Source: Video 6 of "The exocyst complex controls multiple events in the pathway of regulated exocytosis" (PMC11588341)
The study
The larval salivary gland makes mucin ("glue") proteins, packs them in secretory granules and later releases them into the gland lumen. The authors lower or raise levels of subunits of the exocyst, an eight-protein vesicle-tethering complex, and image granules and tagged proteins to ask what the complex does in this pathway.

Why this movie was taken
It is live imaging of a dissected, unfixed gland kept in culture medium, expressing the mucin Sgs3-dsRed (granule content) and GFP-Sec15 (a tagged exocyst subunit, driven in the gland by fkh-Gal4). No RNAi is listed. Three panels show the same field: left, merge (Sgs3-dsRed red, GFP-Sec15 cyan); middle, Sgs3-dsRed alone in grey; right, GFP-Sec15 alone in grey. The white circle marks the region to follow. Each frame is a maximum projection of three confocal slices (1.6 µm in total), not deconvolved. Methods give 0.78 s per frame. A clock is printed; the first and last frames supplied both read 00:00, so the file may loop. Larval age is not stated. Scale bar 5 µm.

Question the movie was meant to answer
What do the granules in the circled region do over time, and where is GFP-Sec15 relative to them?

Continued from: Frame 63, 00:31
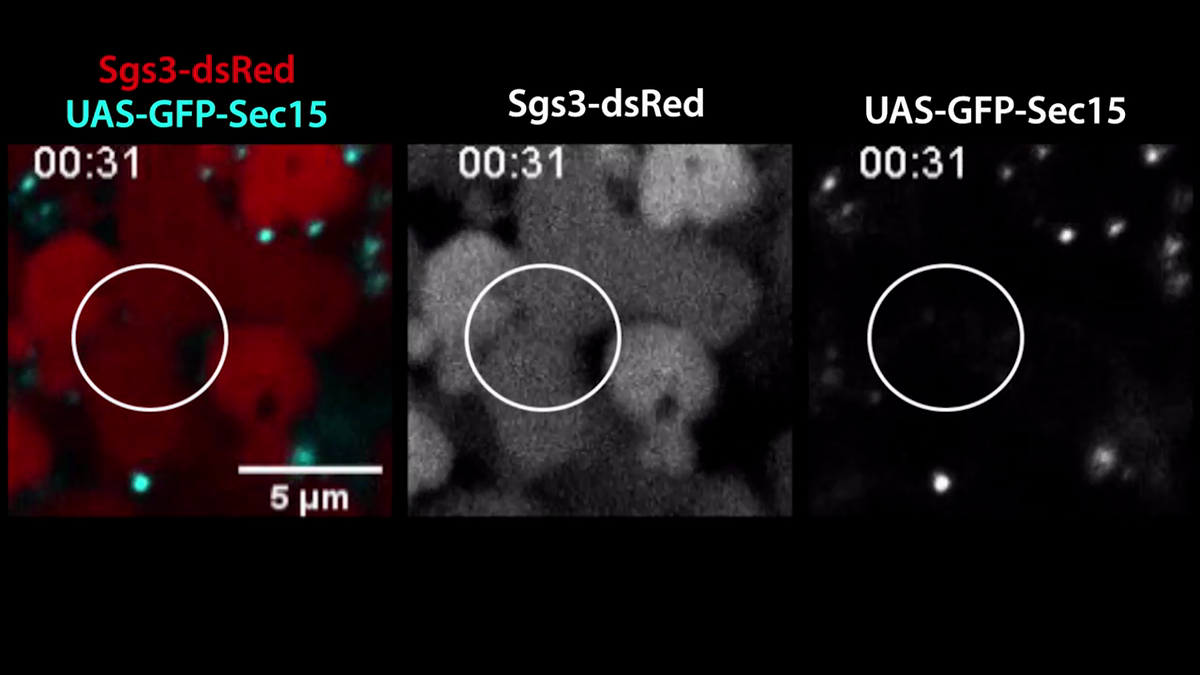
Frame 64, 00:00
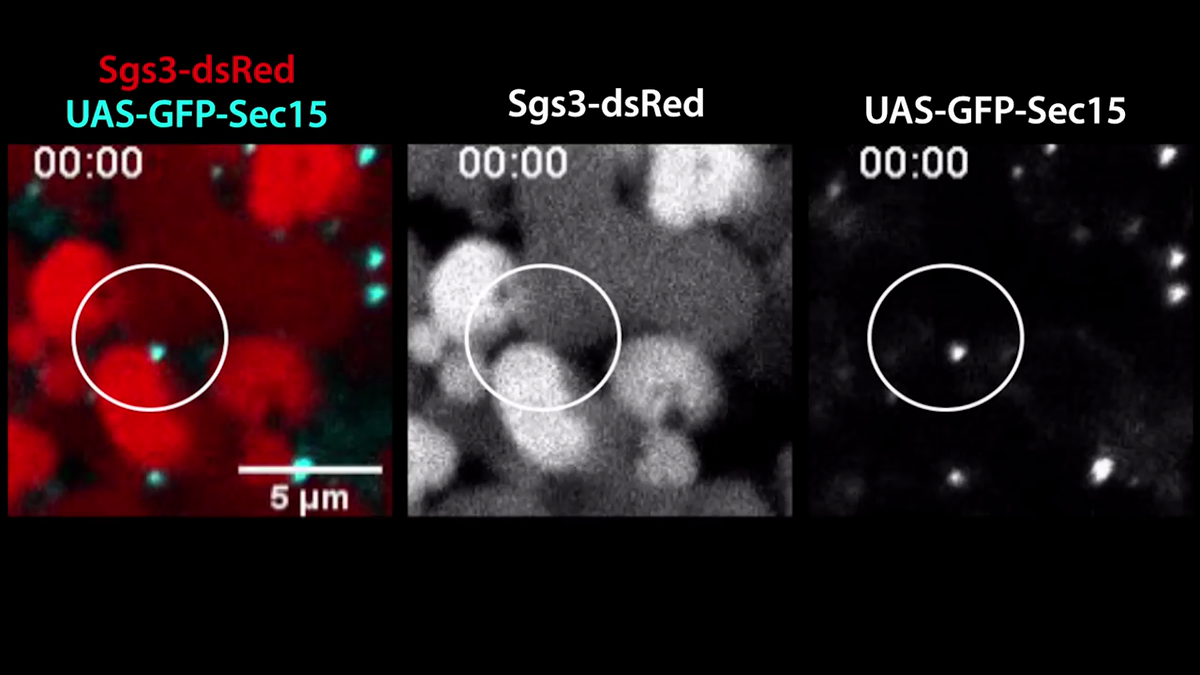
The system has not reversed: the printed clock returns to 00:00 and the original granule arrangement reappears, so the movie has looped. Two separate granules are again visible, with the GFP-Sec15 punctum at the tip of the cargo-rich one.

Set against 00:31, this start shows the net result: the elongated granule delivers its mucin into the large dilute body, and their separate compartments become one two-lobed granule. Bright neighbours lose about 35–55% of their Sgs3-dsRed by 00:31, probably from photobleaching, whereas the large body ends only about 15% below its starting level. Mucin transfer therefore nearly offsets bleaching there, and the elongated lobe loses far more than its neighbours, about two thirds.

Sec15 loss at the junction is stronger and more abrupt than elsewhere. The junction punctum nearly vanishes, whereas three puncta to the right fade gradually by half to three quarters. The one near the elongated granule's other end is brighter at 00:31, partly because fusion shifted it. This fits Sec15 acting before fusion and then leaving the contact, but a single event without Sec15 loss of function cannot show that it is required.

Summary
The larval salivary gland cell stores mucin in granules that can grow by fusing with one another. In this movie one such homotypic fusion takes place. From 00:00 to 00:16, an elongated, Sgs3-rich granule stays docked beside a large, Sgs3-poor body, with a GFP-Sec15 punctum at the contact and no measurable narrowing of the cleft. At 00:17 Sgs3-dsRed has fallen by a quarter in the elongated granule. By 00:18 it is about halved there and nearly 40% higher across the large body, so a pore has opened and mucin has mixed within one or two seconds. The elongated lobe swells at the same time, probably as dilute contents enter it. The Sec15 punctum spreads into a faint ring on the seam, which fades as it widens from about 0.6 µm at 00:19–00:20 to about 1.0–1.2 µm at 00:27–00:29. The seam becomes shallow, probably as the neck widens, but the joined granule does not become round. The clock's return to 00:00 is a loop. A likely sequence is Sec15-assisted tethering, SNARE-driven fusion and dispersal of the tether, though SNAREs and the other exocyst subunits are not visible here.

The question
The circled granules fuse and share their contents, and GFP-Sec15 sits at their junction beforehand, then largely leaves. The movie answers this descriptive question clearly. The frames from 00:00 to 00:16 show Sec15 at the contact between separate granules; those from 00:17 to 00:18 show mixing; 00:21 and 00:30 show one shared content level without the bright punctum. Loss of Sgs3 on one side and gain on the other argue against bleaching or focus drift. What Sec15 does there is answered only partly. Its position and timing suit a tether, but this is one event, with an overexpressed protein, in a projection that cannot exclude a small wedged vesicle. It does not show that Sec15 is required.

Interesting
1. Sec15 does not simply vanish at fusion: it spreads into a ring centred on the seam, and the ring widens over about ten seconds. It may ride on the rim of the opening neck. The ring is seen in several separate groups of frames, so I am fairly confident of it, less so of its meaning. A membrane marker and other exocyst subunits, imaged in three dimensions, would test whether it is the neck.

2. The elongated lobe swells from about 2.5 to 3.0 µm wide as it loses mucin, and it starts to lose signal before the large body clearly gains any. Fluid may flow from the large body into the small one, yet the granule remains two-lobed 13 seconds later. I am confident of the swelling and the delay, not of the flow. Faster volume imaging with a soluble content marker would test it; actin or osmotic perturbation would test what limits rounding.

3. Three other Sec15 puncta, two between the upper right bright granule and the large body and one at the elongated granule's far end, brighten slowly, then jump in brightness and position between 00:16 and 00:18. The shared timing suggests that fusion shifted them into better focus, rather than that new contacts were being prepared. The jump is clear; its cause needs imaging of the full depth.

